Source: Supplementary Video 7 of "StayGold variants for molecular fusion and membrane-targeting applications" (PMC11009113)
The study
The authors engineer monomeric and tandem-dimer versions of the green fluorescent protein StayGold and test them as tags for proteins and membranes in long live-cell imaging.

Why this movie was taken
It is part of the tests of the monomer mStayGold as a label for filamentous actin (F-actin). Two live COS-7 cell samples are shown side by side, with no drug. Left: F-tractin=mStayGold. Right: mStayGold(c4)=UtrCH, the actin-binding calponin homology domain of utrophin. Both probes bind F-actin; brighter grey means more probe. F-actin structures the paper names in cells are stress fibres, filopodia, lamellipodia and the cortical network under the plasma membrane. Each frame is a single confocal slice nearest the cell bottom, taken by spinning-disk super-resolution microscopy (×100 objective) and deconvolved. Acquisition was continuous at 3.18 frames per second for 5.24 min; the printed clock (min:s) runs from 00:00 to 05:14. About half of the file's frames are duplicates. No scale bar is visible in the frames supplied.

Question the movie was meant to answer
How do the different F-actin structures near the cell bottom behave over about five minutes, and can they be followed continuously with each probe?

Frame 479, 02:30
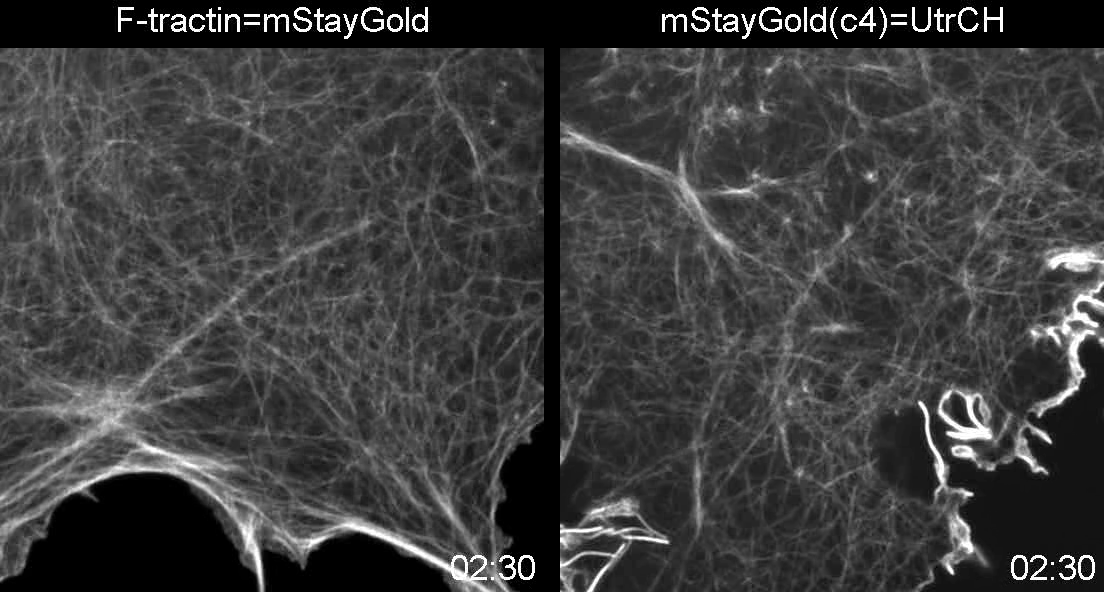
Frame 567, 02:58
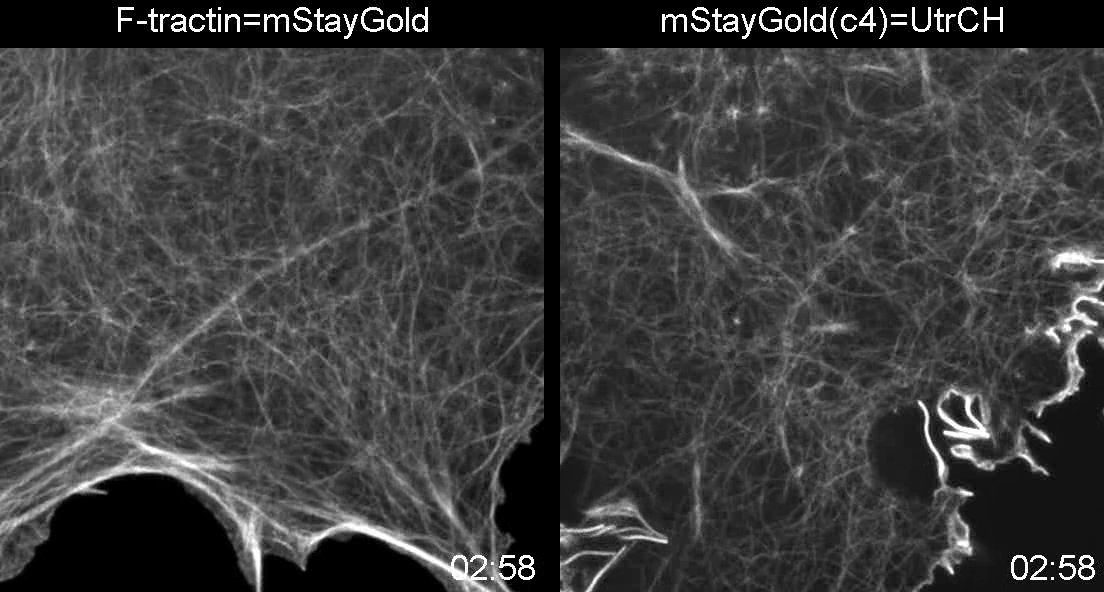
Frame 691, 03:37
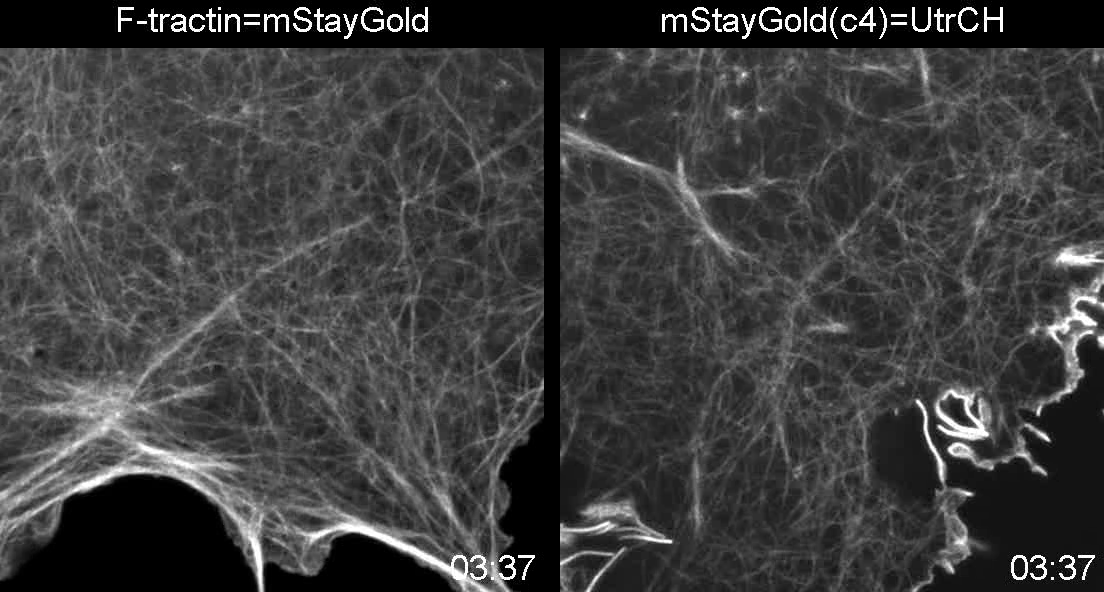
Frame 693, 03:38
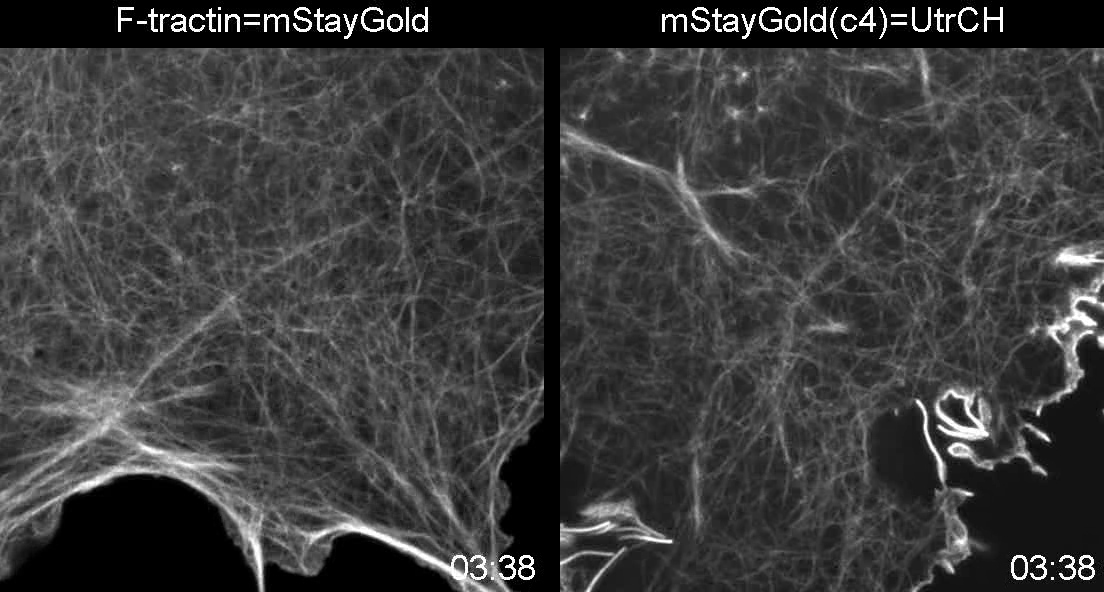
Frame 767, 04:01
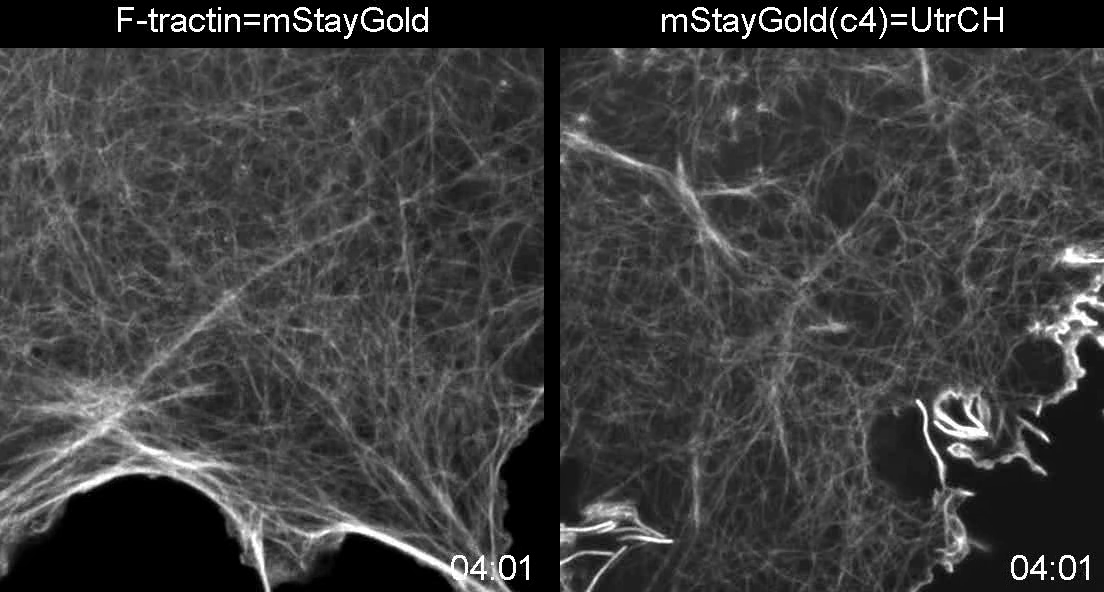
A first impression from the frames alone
A second rounded mesh-free area opens and gains a curved filament border. Seen: early on this area is crossed by filaments. It darkens from about 02:05-02:23. A curved filament outlines its inner side by about 03:37, and by 04:38-05:14 it is a sharply bounded rounded area beside a still-bright edge. Its rounding while the border becomes defined is more than random mesh thinning. Inference: a vacuole or macropinosome pressing on the cortex, membrane lifting off the substrate, a very thin sheet cleared of cortex, or an opening through the cell with an actin cable around it. Faint strands still cross it at times, which argues against a simple complete hole.

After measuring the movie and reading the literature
An already actin-poor patch rounds up
In one cell, a patch about 2 micrometres wide behind a thick folded edge, already poor in actin filaments at the start, becomes somewhat larger and rounder and gains a curved filament border over five minutes, without becoming as dark as the space outside the cell.

This rests on one patch in one cell, filmed in one plane with one label. Height, attachment and membrane position could not be tested.

The UtrCH cell has a thick, folded, almost stationary edge. Behind it lies a patch about 2 um wide that ends the movie nearly filament-free, rounded and bounded on its inner side by a curved filament. That end state is real. From the first to the last fifth of the movie the dark area grows by 18-45% and becomes more circular at all nine thresholds tried, four of them scaled to the adjacent mesh. The inner border moves outward along all ten rays measured.

The first reader's timing is wrong. The patch is already a dark sector at the first frame, about half the grey level of the mesh, crossed by the spokes of an actin aster. There is no step at 02:05-02:23. The patch dims a little, fills partly again around 02:40-03:15 as a bright spot and strands pass through, and then clears. The aster has faded by then and filaments lie along the inner boundary, but whether they are the same filaments was not shown.

Several measurements weaken a strong reading. Growth is not steady, and at two thresholds the second fifth is as large as the last. The patch dims by 21%, the adjacent mesh by 9%, and about one in ten similar boxes in the cell dims as much, so the dimming is not special. Area follows sharpness in part. The rim gains contrast on seven of ten rays only. At the start, sparse mesh elsewhere had equally large gaps. What sets the patch apart is its final size and shape.

The interior remains above the outside background at matched distance from the bright edge. This makes a complete hole unlikely, although haze from the surrounding cell could contribute.

I favour ordinary remodelling of a sparse cortex in a thin or poorly attached margin (about 0.60). Membrane lifting, a vacuole, and focus or mesh fluctuation remain possible. A z-stack with a membrane marker and a volume dye would decide.

The paper describes cobweb networks, asters and rings but not this patch; Supplementary Fig. 18 shows dark places here without comment, and Supplementary Fig. 17 does not address it. The nearest paper opened reports aster-type remodelling in HeLa cortex; true openings with actin rims occur in mutant or toxin-treated cells. What is left as new is small: one rounding, actin-poor patch at a folded edge.

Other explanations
1. Membrane lifting out of the slice (about 0.15). For: one fixed plane, folded edge, residual light could be haze. Against: local change beside a sharp edge. Not excluded.
2. Focus, bleaching, display or ordinary mesh fluctuation producing most of the measured growth (about 0.12). For: area tracks sharpness; adjacent mesh dims 9%; 10.5% of boxes dim as much. Against: area and circularity rise at 9 of 9 thresholds, including four set relative to adjacent mesh; border moves on 10 of 10 rays; sharpness recovers late.
3. Vacuole or macropinosome (about 0.10). For: round outline. Against: starts as an angular sector between spokes, outer side is the cell edge, no closing cup seen, end profile flat at 29-30. Needs a volume dye.
4. Hole through the cell with actin cable (about 0.03). For: curved inner rim. Against: interior 30-36 in the late window, outside 19-20 at the same 8-25 px from the bright edge; crossing filaments; slow change. This test is not decisive, because the interior is enclosed on all sides and may collect more haze than the outside.

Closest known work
Nearest opened: PMC5316839 (passages), stars and asters reorganising in the HeLa basal cortex. Same: aster-type cortical remodelling; left as new: a sparse micrometre-sized patch at a folded edge rounding as an aster fades, in 1 cell.
PMC11524191 (opened, passages): macroapertures in low-F-actin regions of mDia1/3-deficient fibroblasts with uneven rim actin, absent in control cells. Differs: true holes in mutants.
PMC5490010 (opened, passages): actomyosin cable around toxin-induced endothelial tunnels. Differs: true holes.
PMC6056535 (opened, passages): sparse cortex and UtrCH-free membrane that blebs after abLIM1 loss. Differs: fast blebs, knockdown.
PMC8355319 (opened, passages): macropinosomes from ruffles in macrophages. Differs: ruffle closure.
PMC5708734 and PMC8185649: abstract openings only.
Openly licensed titles and abstracts only were searched, so absence of a match is weak evidence.

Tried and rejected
Sudden opening at 02:05-02:23: not in the time course. Stage drift: measured and followed. Focus as the whole cause: argued against by threshold-relative areas and ray positions, though it contributes. My earlier claim that nearby control mesh does not clear: withdrawn. Exceptional darkening: rejected, 10.5% of boxes dim as much. A uniformly brightening rim: not supported on all rays. F-tractin automatic test: failed, outside areas were not fully masked. Darkening of a third small spot (59 to 39) used a fixed, not drift-followed box, so it is not used as evidence. Single-threshold segmentation merged or split regions at some frames, hence nine thresholds. One search was refused at the limit.

